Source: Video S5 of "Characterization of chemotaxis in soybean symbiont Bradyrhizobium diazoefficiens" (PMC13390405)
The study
The authors delete the three predicted cheA genes (each encoding a chemotaxis histidine kinase) of the soil bacterium B. diazoefficiens USDA110, singly and in combination, and test what each contributes to chemotaxis and motility.

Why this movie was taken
It is one of five example movies, one per strain, from single-cell tracking in liquid. This one shows the double deletion mutant ΔcheA1ΔcheA2. Live cells are stained with SYTO9, a membrane-permeable nucleic acid dye (green), resuspended in liquid (motility medium in the video legend, saline in the methods), and sealed between slide and coverslip with no attractant gradient stated. Single panel, confocal fluorescence at 30°C, about 17 frames per second. The printed scale bar is 20 µm (the legend's 5 µm does not match). The printed clock runs from 00:13 to 00:59, probably min:s, but its format is not stated and the methods describe 30 s recordings.

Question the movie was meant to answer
How do individual cells of this mutant behave in liquid medium, and do they move?

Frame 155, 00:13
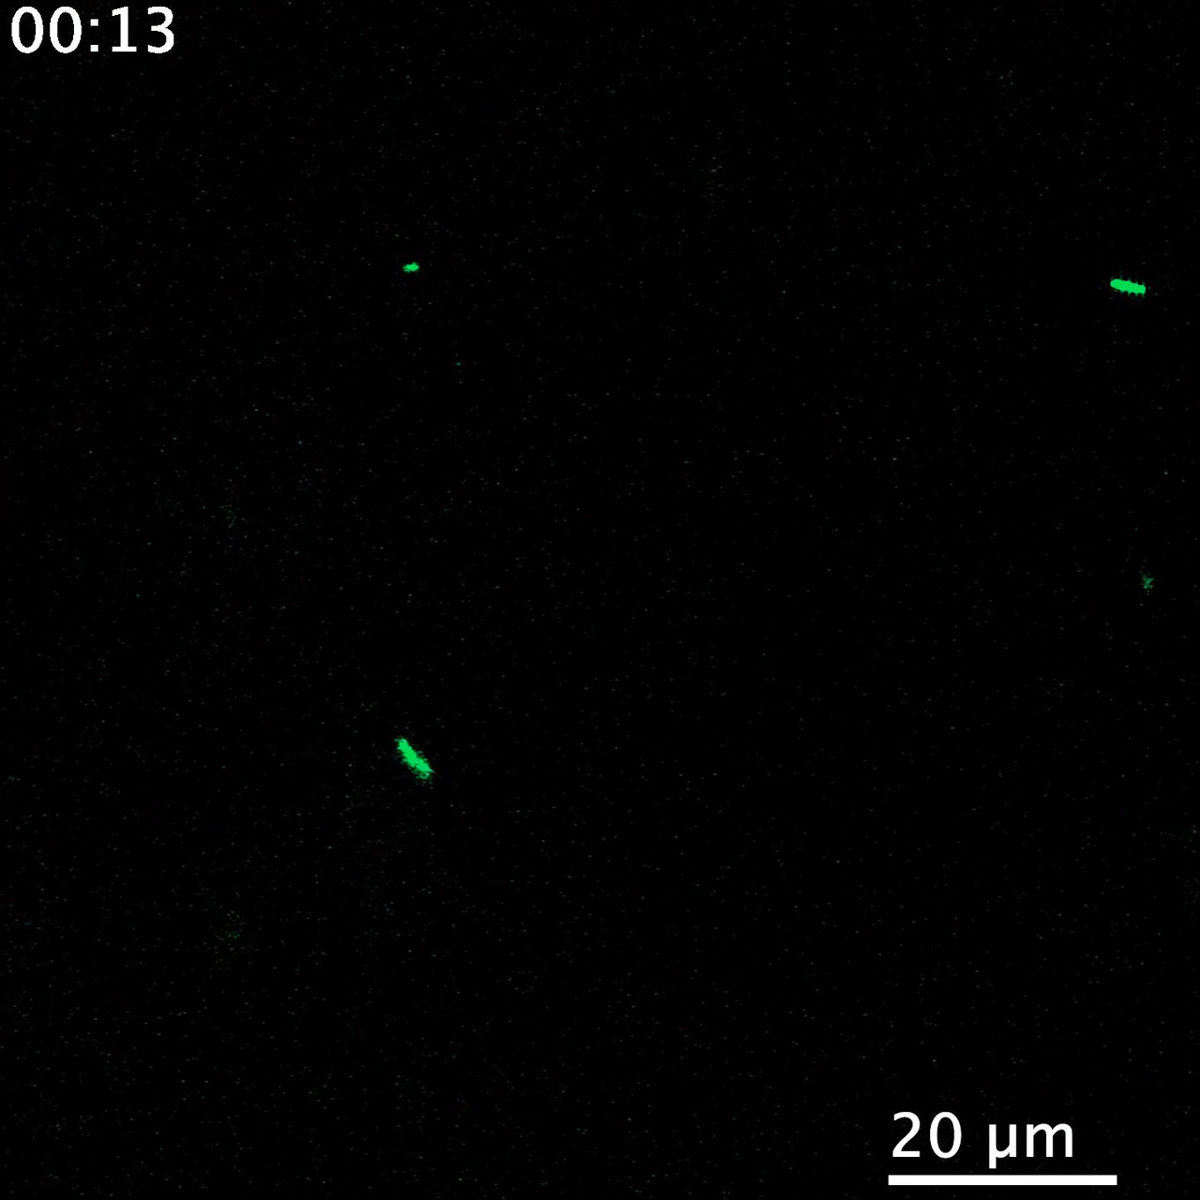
These are single cells of the soybean symbiont *Bradyrhizobium diazoefficiens*, rods that in earlier work swim with two flagellar systems: one subpolar flagellum and a set of lateral flagella. In the standard bacterial pathway, chemoreceptors regulate the kinase CheA, which phosphorylates CheY, and CheY-P binds the flagellar motor to change its rotation. CheA therefore steers, while the ion gradient across the membrane powers rotation. This mutant lacks cheA1 and cheA2 but keeps cheA3. If the missing kinases only steer, the cells should still swim, perhaps with altered turning; if they also affect flagellar assembly or motor function, swimming itself should suffer. With no stated attractant gradient, the movie tests motility and turning rather than chemotaxis.

SYTO9 bound to nucleic acid marks the cell bodies, not the flagella. The cells are sparse and separate: two lie lengthwise in the focal plane as rods about 3–4 µm long, while a shorter spot and a faint one are probably cells tilted or partly outside the plane. The ragged edges of the rods could reflect movement during the scan, but noise could do the same, so one frame cannot separate swimming from Brownian jiggling, drift or attachment to the glass.

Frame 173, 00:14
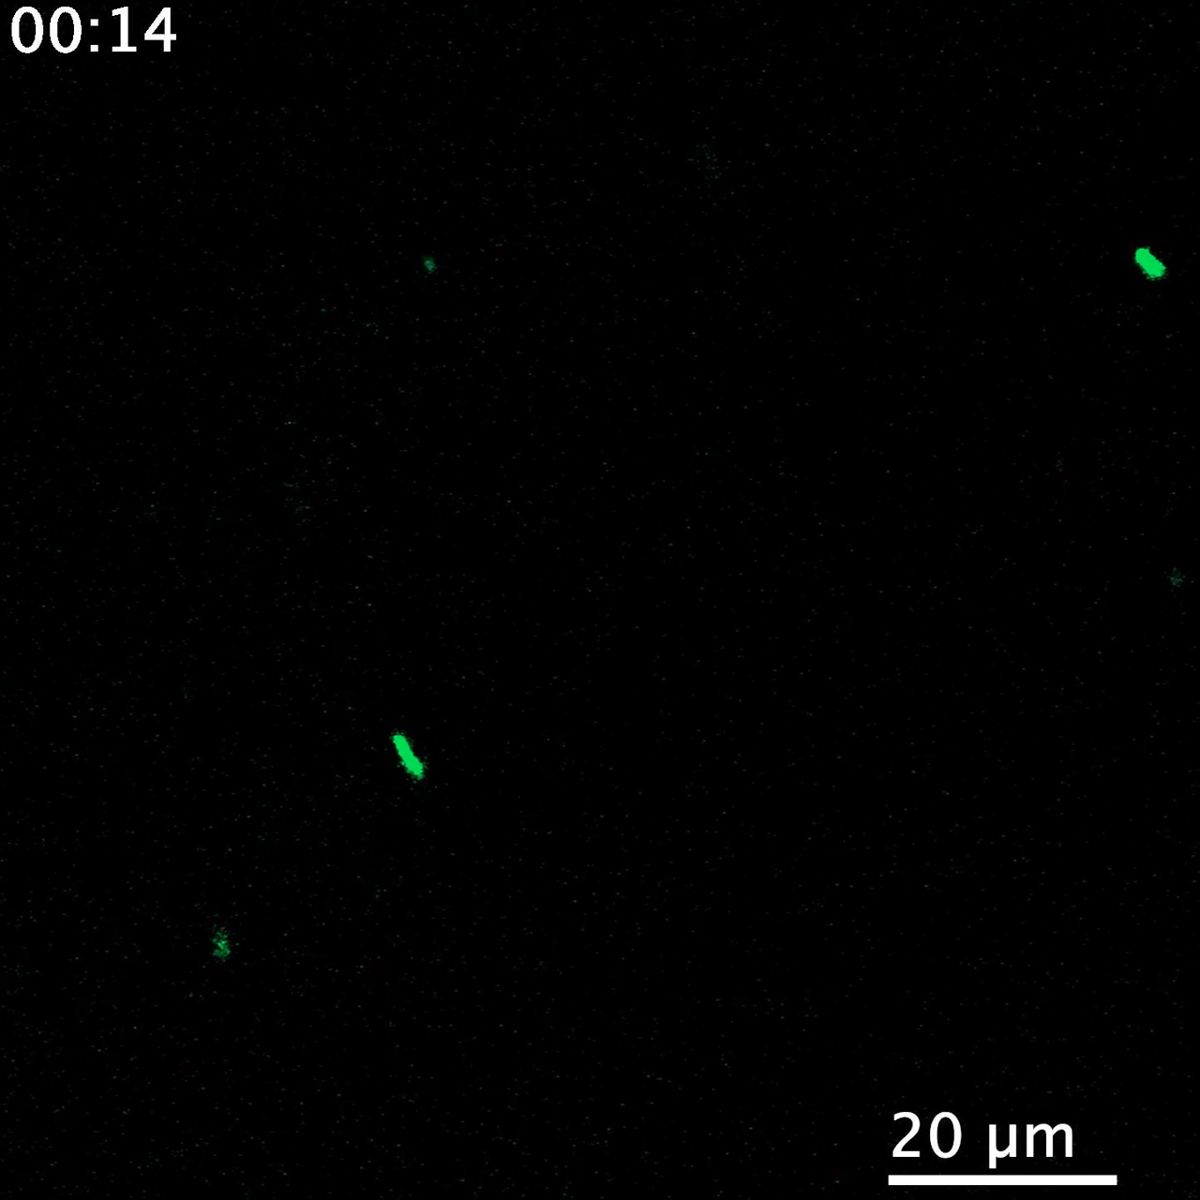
At least one cell of this mutant is probably swimming. Between the two moments shown, a cell enters the focal plane in the lower half of the field, to the side of the steady rod, and leaves again. If its four consecutive sightings are one cell, it travels about 8.5 µm in half a second along a nearly straight path, roughly 17 µm/s by the printed clock. Diffusion would carry such a rod about 1 µm in that time, and its neighbours show no matching flow. So losing cheA1 and cheA2 does not abolish flagellar thrust in every cell, though one short pass cannot show turning or which flagellar system drives it.

The other cells mostly jiggle. The upper rod near the edge of the field shifts about 3 µm and changes orientation repeatedly, appearing shorter at times, probably as it tips out of plane; rotational diffusion, perhaps with drift or weak flagellar activity, could explain that. The other rod stays within about 1 µm, perhaps held near the glass.

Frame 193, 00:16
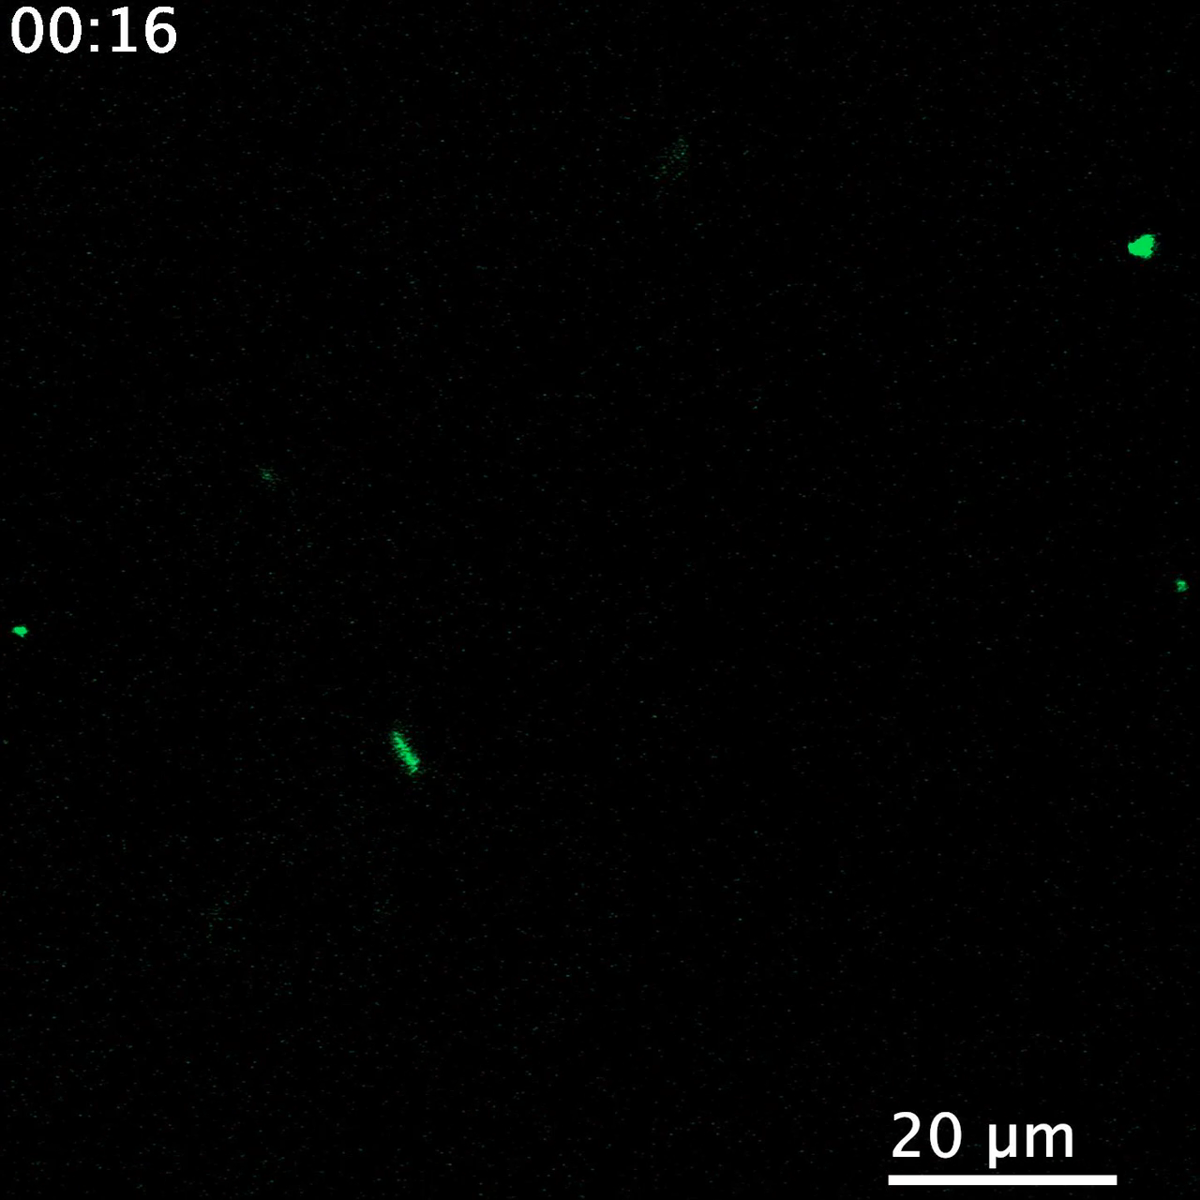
Most of the visible mutant cells are turning and shifting depth rather than swimming, and no second swimming track can be traced. The upper rod swings by roughly a quarter-turn within half a second, yet ends less than 2 µm from where it began. That is quick for in-plane rotational diffusion of such a rod, but the cell looks shorter partway through, and a rod tipping toward the optical axis can appear to turn sharply. Brownian tumbling therefore remains plausible, as does weak or uncoordinated flagellar thrust.

The steadier rod barely moves sideways but grows dimmer and patchier, so it is probably leaving the focal plane; this weakens the idea that it is held near the glass, unless the focus itself drifted. One faint cell below it fades away, while another near the field's edge sharpens and then dims.

At the end, a compact cell appears at the opposite edge. Its sudden arrival could be swimming, but one sighting gives no path or speed.

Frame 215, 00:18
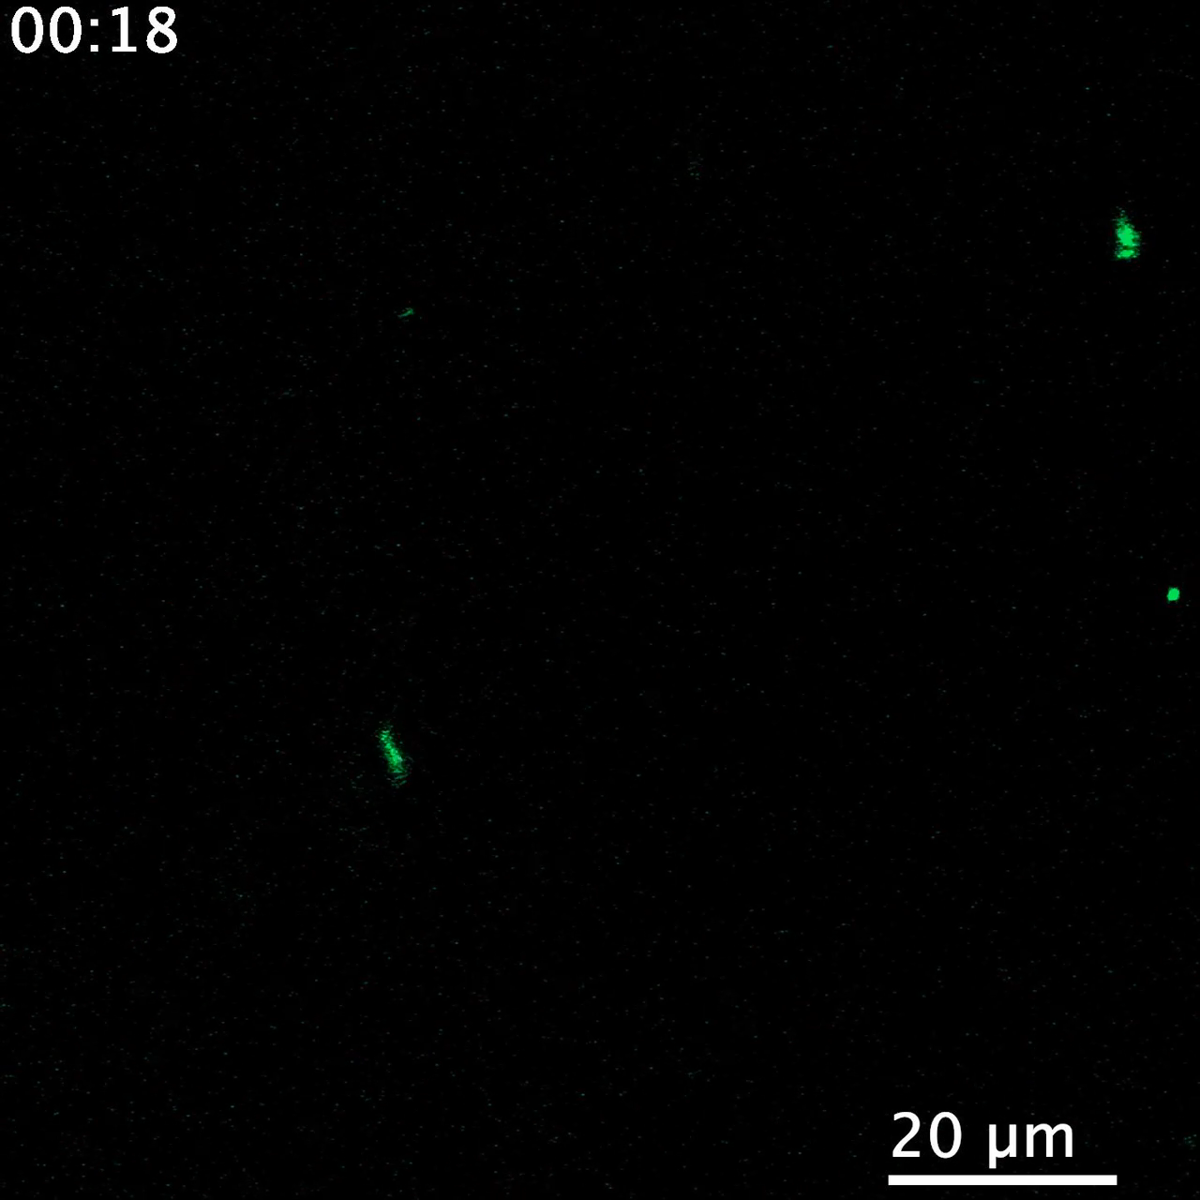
The persistent mutant cells remain free in the liquid but make no sustained swimming runs. Over roughly two seconds, the lower rod, the upper rod and the small cell near the edge each end only about 1–2 µm from where they began, about what Brownian motion alone would give rods this size. The upper rod changes from compact to elongated, shortens and tilts, then lengthens again, so it is probably rocking in and out of the plane; weak flagellar activity remains possible. The lower rod dims and then partly recovers, which fits wandering in depth better than the steady departure suggested earlier. The small edge cell sharpens meanwhile, so a uniform loss of focus does not explain these changes well.

The compact cell at the opposite edge vanishes within about 0.2 s, and another small cell appears above the lower rod at the end. Either could be a swimmer crossing the plane, but neither gives a traceable path, so this interval adds no firm evidence of motility.

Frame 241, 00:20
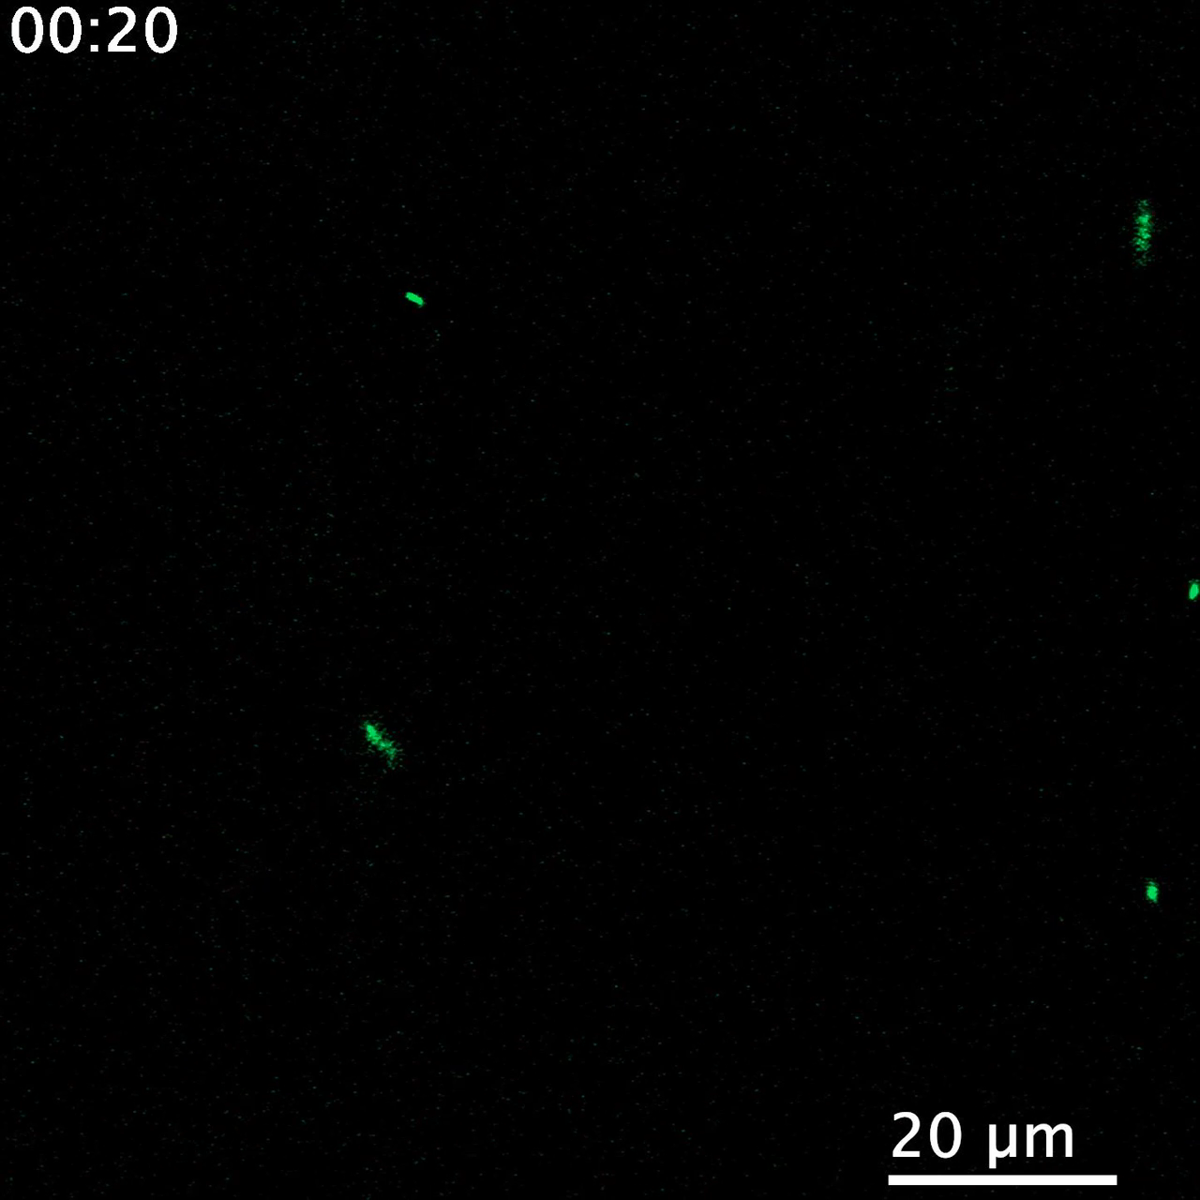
The mutant population now looks split between two behaviours: persistent cells wander in place, while others swim through the thin focal plane. Two compact cells appear together near the field edge beyond the lower rod. One heads straight out of the field, covering about 7 µm in a third of a second, roughly 21 µm/s; the other moves about 5 µm in a different direction at about 14 µm/s before fading. Brownian motion would carry such cells under 1 µm in that time, and their different headings argue against a shared flow, so flagellar propulsion is the likelier cause, though three sightings of each say little about turning.

Both rods end about 1.5 µm from their starting points, in different directions. The upper rod dims and grows patchy while the small cell above the lower rod sharpens within about half a second, so they are changing depth independently. That small cell stays within about 1.5 µm, making the earlier suggestion that it was a swimmer unlikely. The compact edge cell reorients repeatedly and slips briefly out of view. Below it, another cell comes into focus at the end, with too little track to judge.

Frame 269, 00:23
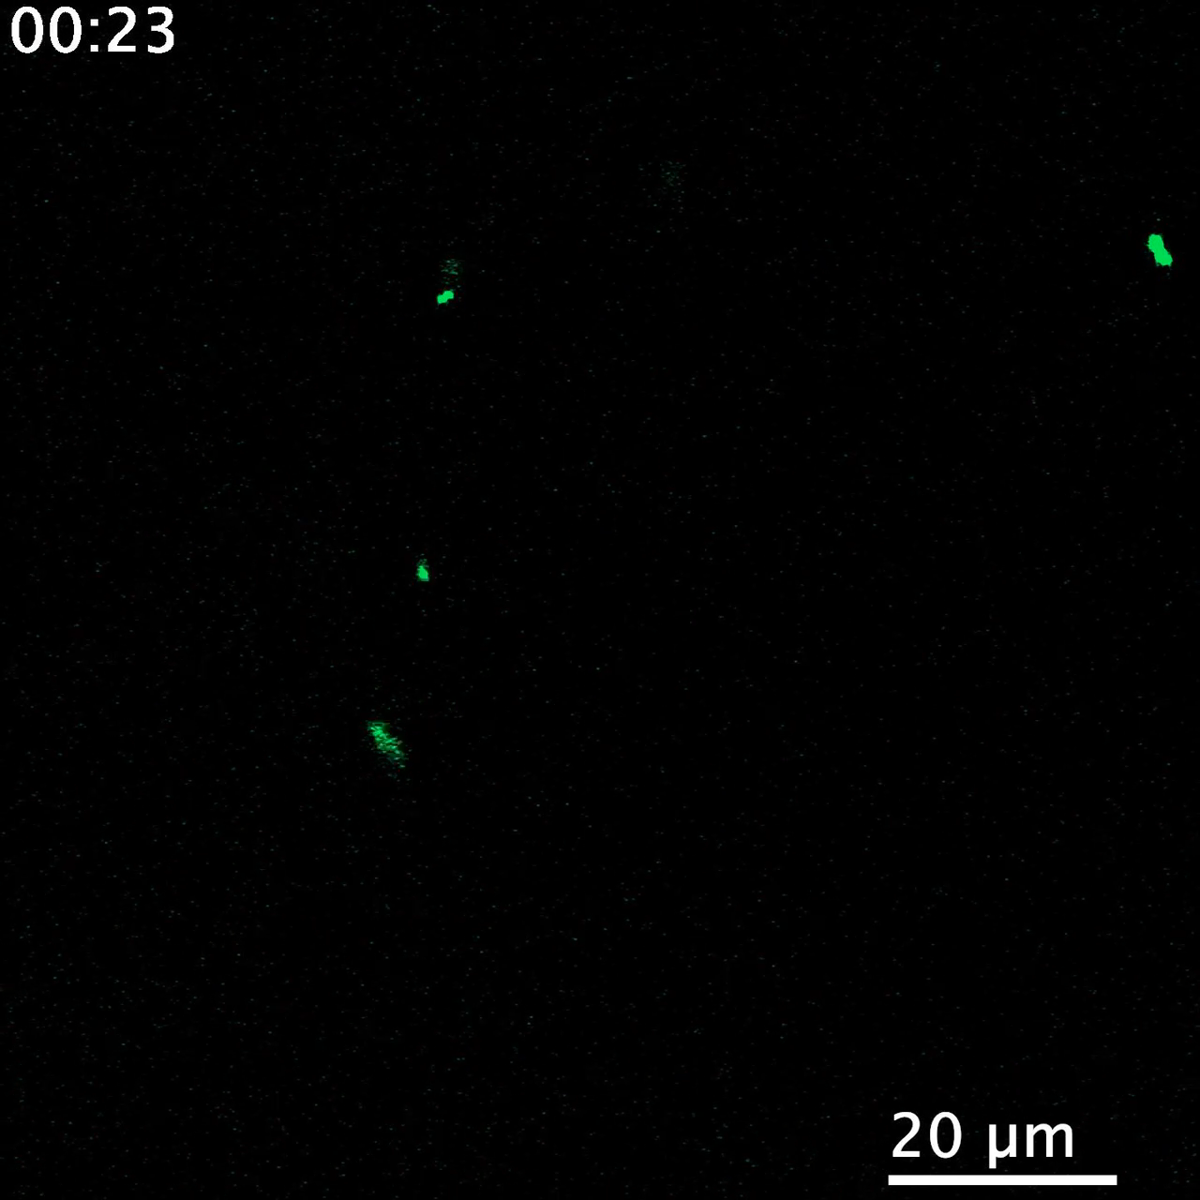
Another mutant cell swims right across the field, giving the strongest evidence yet that flagellar thrust survives without CheA1 and CheA2. It starts inward of the upper rod and can be followed for about 45 µm in just over two seconds, ending sharp beside the small cell above the lower rod. Its speed is steady at about 20 µm/s, near the earlier estimates. The path bends gently with no reversal seen, as might be expected if CheA loss reduced turning, but one track without a wild-type comparison cannot show that. It alternates between sharp and faint, so it also shifts in depth.

The compact cell low at the field's edge moves about 6 µm outward in around 1.5 s as it blurs and disappears, farther than diffusion readily explains; weak thrust or local drift could do it. The lower rod stays in place, while the small cell above it keeps reorienting and then fades just as the swimmer arrives, so the two are easily confused at the end.

The upper rod becomes shorter as it sharpens, so defocus probably exaggerated its earlier length, and compact cells need not be tilted, as I suggested before.

